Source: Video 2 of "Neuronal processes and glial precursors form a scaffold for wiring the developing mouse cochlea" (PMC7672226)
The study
Spiral ganglion neurons (SGNs) send peripheral processes out of the ganglion, through mesenchyme, towards the organ of Corti. The authors use time-lapse imaging of embryonic cochlear explants and 3D reconstructions to study how these processes grow and what they contact.

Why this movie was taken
It is one of three movies covering successive regions of the path. This one shows region 1 (R1), within 50 µm of the ganglion border, in the mid-base of a cochlea at about E14.25. Genotype Bhlhb5Cre; Ai14: SGNs are labelled in bulk with tdTomato, shown here as dark signal on a light background; other cells are unlabelled. Single panel after a title card. Confocal stacks, 60x oil lens, 37 °C, taken every 7–14 min in this study; the printed clock is hh:mm and reads 06:04 in the last frame. The scale bar is unlabelled in the movie (10 µm in the matching figure panel). Image orientation is not stated.

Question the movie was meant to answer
How do SGN peripheral processes move over time in the region next to the ganglion?

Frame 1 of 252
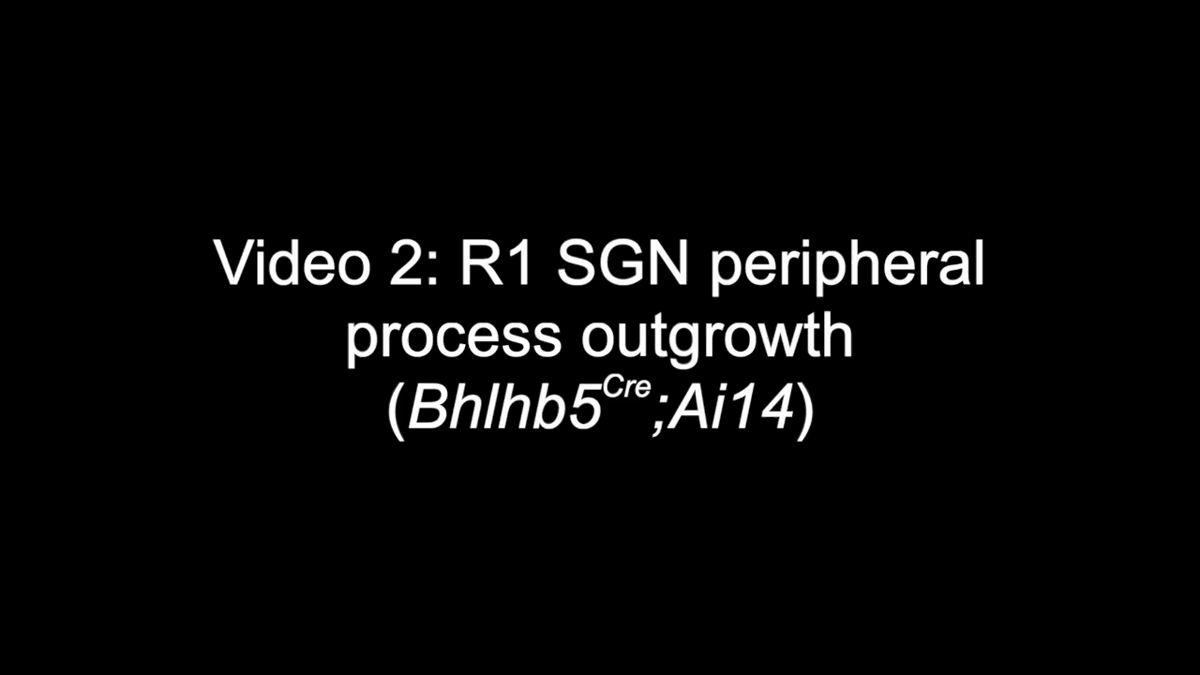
Spiral ganglion neurons are the bipolar afferents of hearing: each sends a central axon toward the cochlear nucleus and a peripheral process outward to the organ of Corti, where it will innervate hair cells. To get there, the peripheral process must leave the ganglion and cross a belt of otic mesenchyme, in the company of neural crest-derived Schwann cell precursors. A growth cone at its tip does the steering: actin-driven filopodia and lamellipodia probe nearby surfaces, adhesion to a suitable substrate lets the tip pull forward, and microtubules then consolidate the new shaft. Known guidance systems here include Eph/ephrin and semaphorin signalling, and later-growing processes often fasciculate into radial bundles.

At about E14.25 in the mid-base, this crossing should be under way. The experiment follows the first 50 µm beyond the ganglion border and asks whether processes there advance steadily and straight, or pause, retract and turn. Bhlhb5Cre; Ai14 fills many neurons with tdTomato, so glia and mesenchyme, the likely substrates, are present but unseen, and neighbouring processes may be hard to separate.

The frame is only a title card naming region, process and genotype, so it gives no evidence yet about the state of the neurons.

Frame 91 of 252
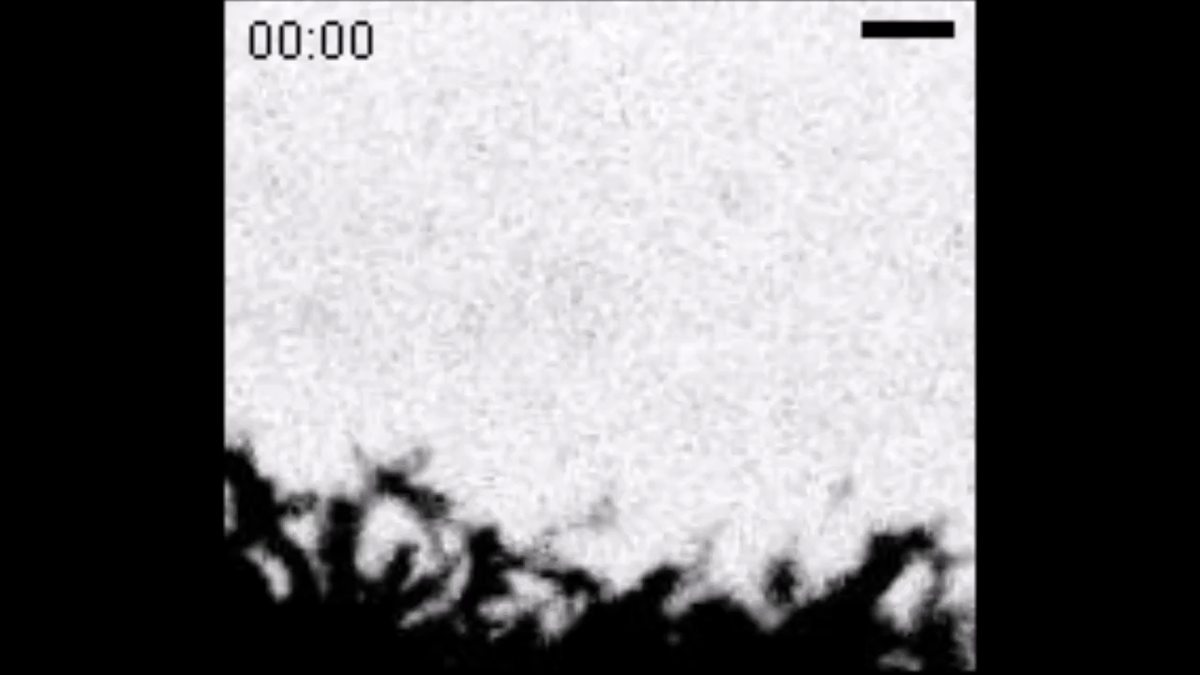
At the start of recording, the spiral ganglion neurons are only beginning to send peripheral processes out of the ganglion. Their densely packed, tdTomato-filled cell bodies and neurites merge into a continuous mass, and from its edge short processes reach roughly 10–20 µm, if the bar is 10 µm. The mesenchyme ahead holds no visible labelled process, so in this field these neurons appear to be the leading front, with no earlier axons to follow. Unlabelled glia could still be there.

The processes do not share one heading. Some point outward, while others lean sideways or arch over toward a neighbour, enclosing unlabelled gaps that probably hold glia or mesenchymal cells. This suggests that outward guidance is still weak or locally contested here, though a single time point cannot show turning. Several tips end in faint, thin or forked extensions, probably growth cone filopodia and lamellipodia, whose small volume holds little cytosolic tdTomato.

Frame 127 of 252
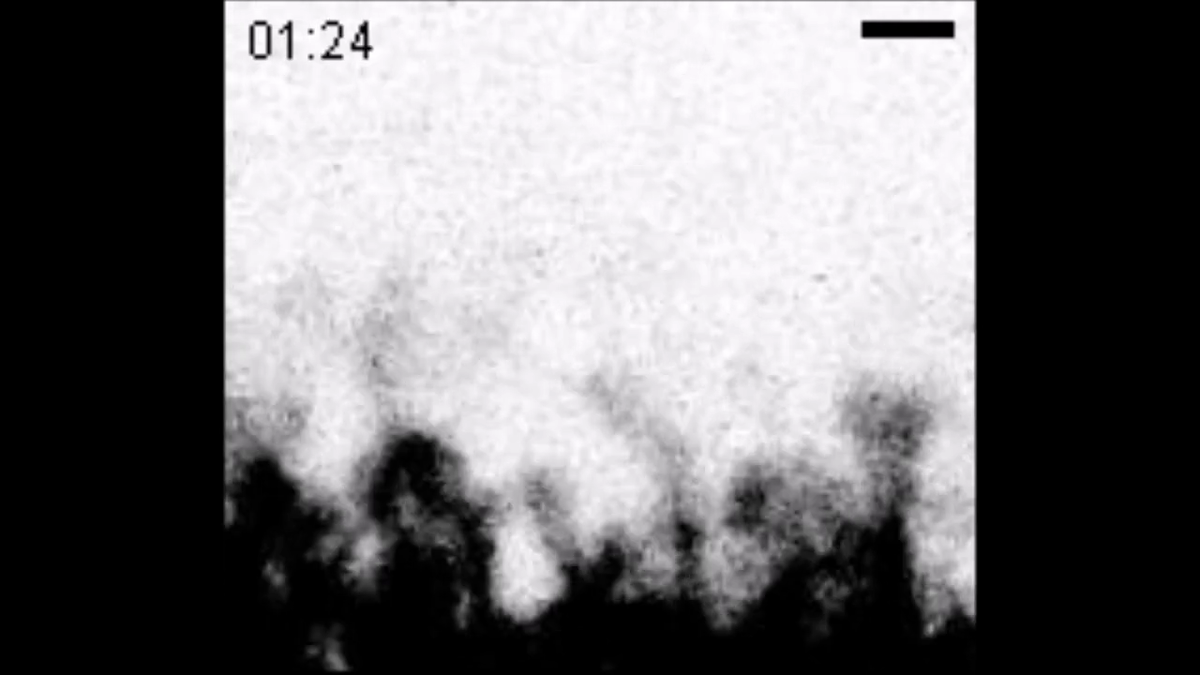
The spiral ganglion neurons are pushing their peripheral processes into the mesenchyme, but by probing and partial withdrawal rather than steady advance. The labelled front as a whole gains only about 6–11 µm in 84 minutes, assuming a 10 µm bar, and individual processes fare differently. One straightens by 00:14 and carries a swollen tip, probably a growth cone, about 5 µm farther out by 00:28, but by 00:42 that tip is gone from its outer position while its neighbours hold theirs, consistent with retraction. A slender process seen from 00:56 makes almost no outward progress, and its tip swings about 6 µm sideways. Another farther along the border keeps its ground and creeps outward.

This supports locally contested guidance: probably, protrusions that find no adhesive partner, or meet a repellent cell, collapse before microtubules stabilise them. The image softens through this interval, so some losses may be focus drift. A faint haze ahead on one flank hardly moves and, apart from one faint strand rising toward it, lacks the shape of a process, so it is weak evidence for any earlier axon there.

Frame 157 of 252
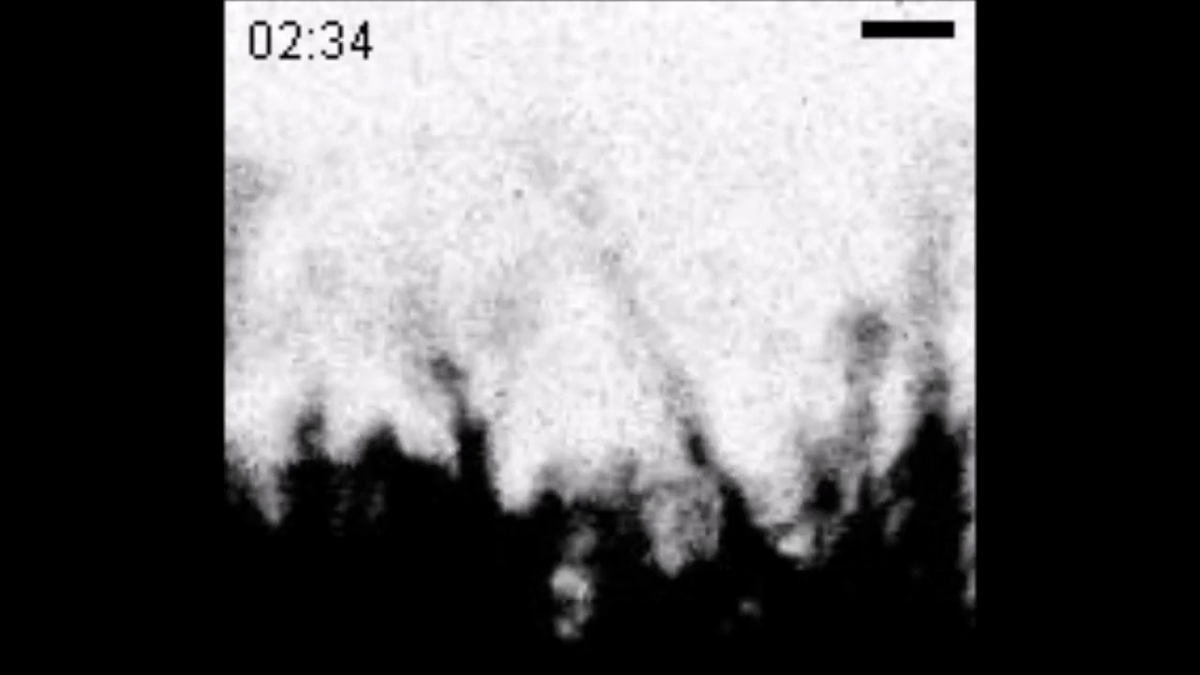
The spiral ganglion neurons now shift from probing toward sustained outgrowth, though not in step. The slender process that had swung sideways without advancing starts moving outward after 01:38: its faint tip gains about 4 µm by 01:52 and then 7–8 µm in each interval, close to 30 µm per hour. By 02:34 it is a straight, oblique shaft about 40 µm long, against roughly 20 µm at 01:24, assuming a 10 µm bar. Its stall was therefore a pause rather than failure. A swelling near the ganglion at 02:06 lies on the same line but well behind the tip, so it is probably a varicosity or a second process following.

Farther along the border, a broad tip shrinks by 01:52, then two neighbouring processes extend from 02:06, one of them carrying a bulbous tip about 10 µm outward in the last 14 minutes. I cannot tell whether the shrunken process itself regrew.

Probably, growth cones are finding adhesive glial or mesenchymal surfaces, letting microtubules invade and stabilise the shafts. Headings still differ, so the straight growth is locally directed rather than uniformly radial.

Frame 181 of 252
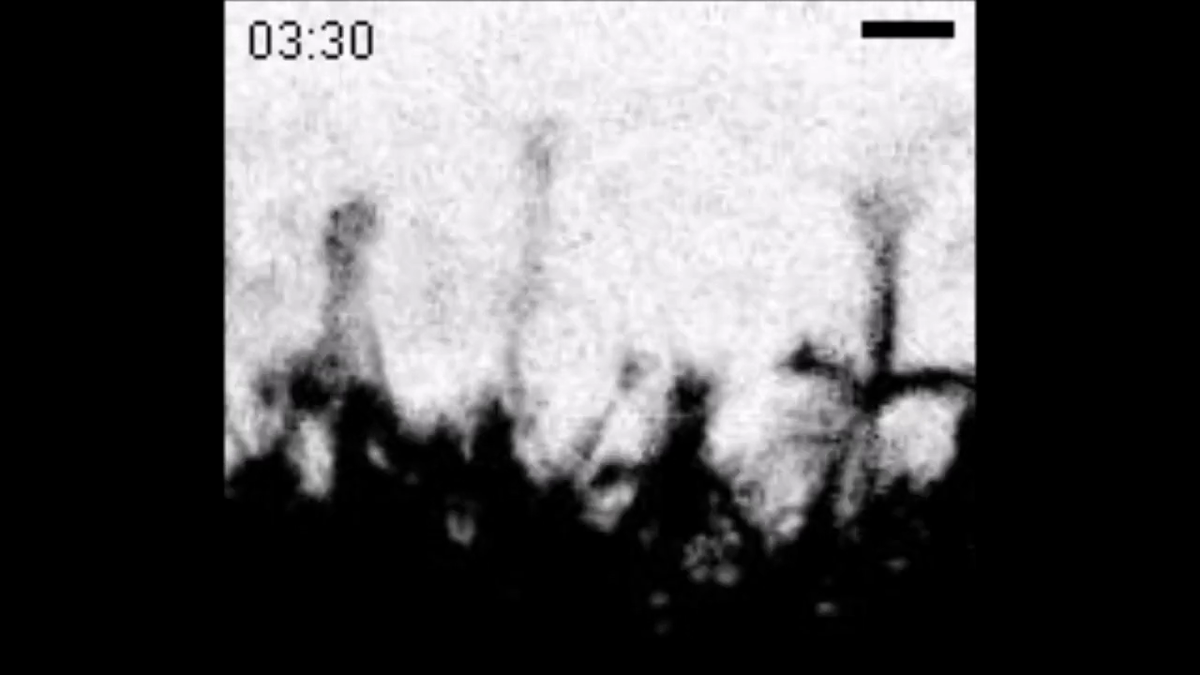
The spiral ganglion neurons keep exchanging one exploratory process for another, so long extension does not yet mean commitment. The oblique shaft shortens from its tip between 02:48 and 03:16, by 7–8 µm per interval, while holding its line, leaving a blunt stub at the border by 03:30. This is most consistent with retraction, though some fading could be focus. My earlier idea of sustained outgrowth on stabilised microtubules was therefore premature for this process.

Elsewhere, the bulbous-tipped process advances about 10 µm by 02:48 and nearly as much again by 03:02, then falls back about 5 µm and by 03:30 ends in a splayed, probably enlarged growth cone. Its neighbour on the flank, just as tall at 03:02, is gone by 03:16. Two other processes extend radially from 03:16, both with swollen tips.

Also at 03:16, a thick lateral neurite bends over from the base of that lost neighbour to the surviving shaft, and by 03:30 a short, forked process projects on the far side. The neighbour may have turned and crossed, or a side branch may have taken over. Such contact may precede fasciculation, but overlap in this bulk label cannot prove adhesion.

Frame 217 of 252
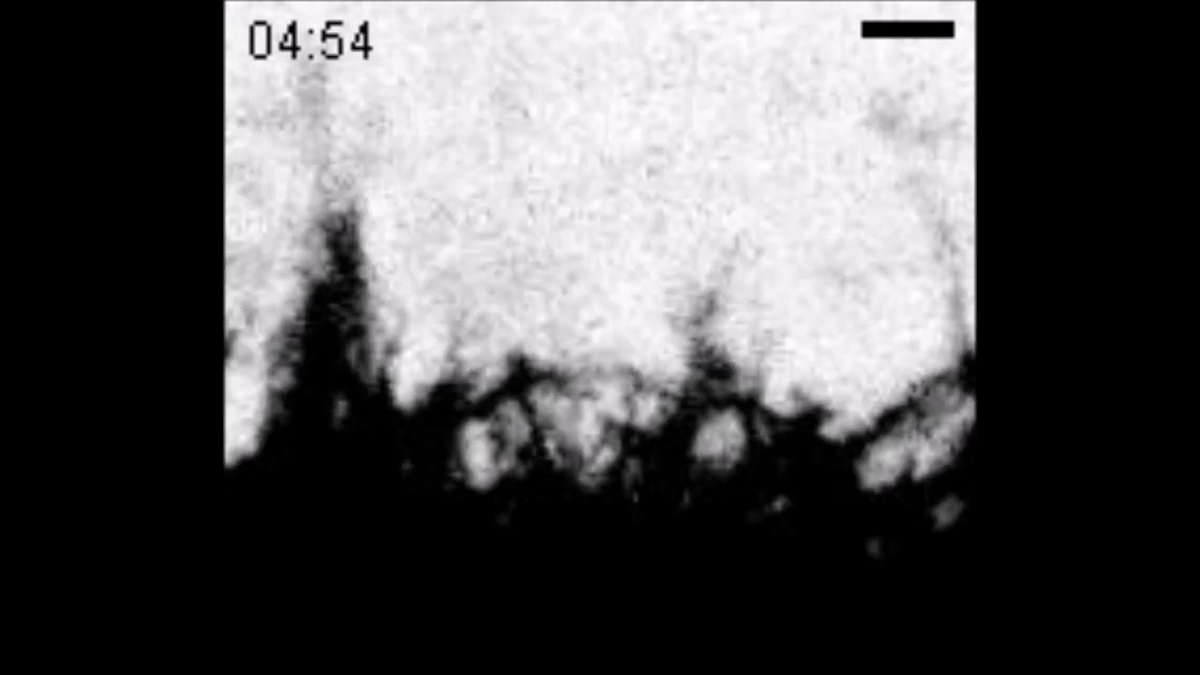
The spiral ganglion neurons are diverging in fate: one group builds a radial path while others withdraw. On one flank, a process gains about 15 µm between 03:30 and 04:12 (assuming a 10 µm bar), veering sideways as it goes. By 04:54 a thick cone about 20 µm tall stands at its base, with a faint extension beyond. Neighbouring neurites have probably gathered around this path, which would suit early fasciculation, but the bulk label cannot separate them.

The process with the splayed tip holds until 03:44, loses roughly half its length by 03:58 and is nearly gone by 04:12. Its broad growth cone was thus probably pausing before collapse. The tall middle process loses more than half its height by 04:12, shows a faint swollen tip again at 04:26 and is gone by 04:40, although its faintness makes focus drift possible.

The lateral neurite outlasts the shaft it crossed, so that contact did not secure radial growth. It already reaches a neighbour's process at 03:44, some 15 µm beyond the shaft, and at 04:12 the two form a continuous bridge along the border. Neurites still arch sideways at 04:54, perhaps around unlabelled glia.

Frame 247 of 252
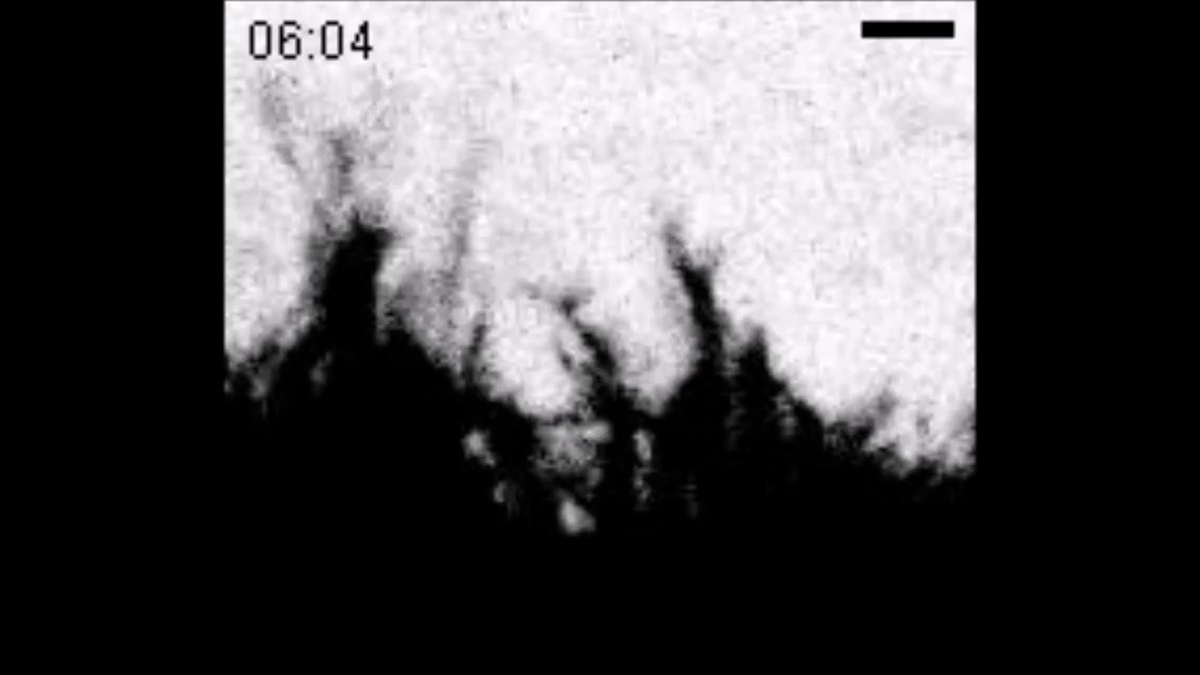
The spiral ganglion neurons end the recording still exploring, but with more neurites leaving the ganglion. The thick flank column persists for the full 70 minutes, gains about 5–10 µm by 05:36, and splays into faint, diverging extensions before its dense part falls back to near its starting height. A shared base evidently does not fix the heading of its tips.

My "diverging in fate" reading was too strong: the middle border is active again. A second thick outgrowth rises there from 05:08 and by 05:36 is a rounded mass about 8 µm wide, either gathered neurites or a cell body moving outward. A slender process at its edge keeps its reach from 05:08, then thickens, and by 06:04 is an oblique shaft nearly 20 µm long.

A lateral neurite now spans the stretch between this mass and the column. It lies farther along the border than the earlier bridge, so it may be an extension of it or a different neurite. Radial processes cross it without visibly turning along it. One shortens after 05:08, and a process with a swollen tip occupies that spot at 05:50. The lateral neurite draws straight by 05:36, probably under tension between two attachments, and is no longer distinct at 06:04. Next to the ganglion, outgrowth is therefore probably trial and error, with contact on unseen glia or mesenchyme possibly deciding which processes survive.

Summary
Spiral ganglion neurons must send peripheral processes out of the ganglion and across mesenchyme to reach hair cells. Growth cones at their tips probe for support, and shafts last only if adhesion and microtubules stabilise them. None of that machinery, nor the glia, is labelled here.

At the start, short processes with mixed headings edge the ganglion. By 01:24 some have extended, swung sideways or withdrawn, for a net gain of only about 6–11 µm (assuming a 10 µm bar). One process that had stalled then advances at close to 30 µm per hour to become an oblique shaft about 40 µm long by 02:34, and shortens to a stub by 03:30. Another extends until 03:02, forms a splayed tip, holds until 03:44 and is nearly gone by 04:12. A lateral neurite reaches a neighbour by 03:44. Another stretch of border is bridged from about 04:54 to 05:50, by the same or a different neurite. A thick flank column stands by 04:54 and persists, splaying at its tips, while a second thick outgrowth and an oblique shaft stand mid-border by 06:04. The neurons thus gain ground through repeated turnover, although focus drift may explain some losses.

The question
Next to the ganglion, peripheral processes move exploratorily: they extend, pause, shorten, swing and sometimes run sideways along the border, with only gradual net outgrowth. Long straight shafts do form, but length does not guarantee persistence. The movie answers this partly. It shows the style of movement well: probing to 01:24 (frame 127), oblique extension at 02:34 (frame 157), its loss by 03:30 (frame 181), sideways neurites at 04:54 (frame 217) and renewed outgrowth at 06:04 (frame 247). It cannot follow many single processes, because bulk label merges them and focus varies. Nor can it tell separate neurons from branches of one: in the authors' sparse-label companion movie of this region (Supplementary Movie 5), a single border neuron carries several branches that extend, bend and shorten. It also cannot show what the processes contact, or whether R1 differs from regions farther out.

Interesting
First, the labelled border itself shifts outward by about 16 µm on average between 01:24 and 06:04, unevenly (8–21 µm along its length) and mostly before 03:58. Up to 03:44, texture deeper in the ganglion shows little net shift, so simple drift is unlikely to explain the early part; later the signal saturates and this cannot be judged. Neurites may be filling the space, or cell bodies may be moving. In Supplementary Movie 5 a border cell body shifts outward by about two of its own lengths in 4 h 40 min, though drift there was not excluded. I am fairly sure of the shift but not its cause. Sparse neuronal label with a nuclear marker and a mesenchymal reference would separate these.

Second, neurites repeatedly enclose rounded unlabelled gaps about 5–8 µm across, as at 04:54. These could be Schwann cell precursors or mesenchymal cells that neurites grow around. The gaps are clear, but their identity is a guess. In the companion Supplementary Movie 9, a process runs along a labelled glial precursor while its tip withdraws and re-extends, so glial contact is plausible here. Mice lacking Sox10 in neural crest still send afferents to the organ of Corti, but with displaced neurons and irregular radial bundles (PMC3981815), so glia may organise outgrowth more than permit it. A glial reporter in this region, then glial ablation, would test whether process survival depends on them.

Third, the thick column outlasted several slender processes, so grouped neurites may stabilise one another. Confidence is low: this is one column, thick structures tolerate defocus better, and at least one slender process also lasted from 05:08 to the end. Sparse labelling could compare retraction of solitary and bundled processes, with adhesion molecules then blocked.

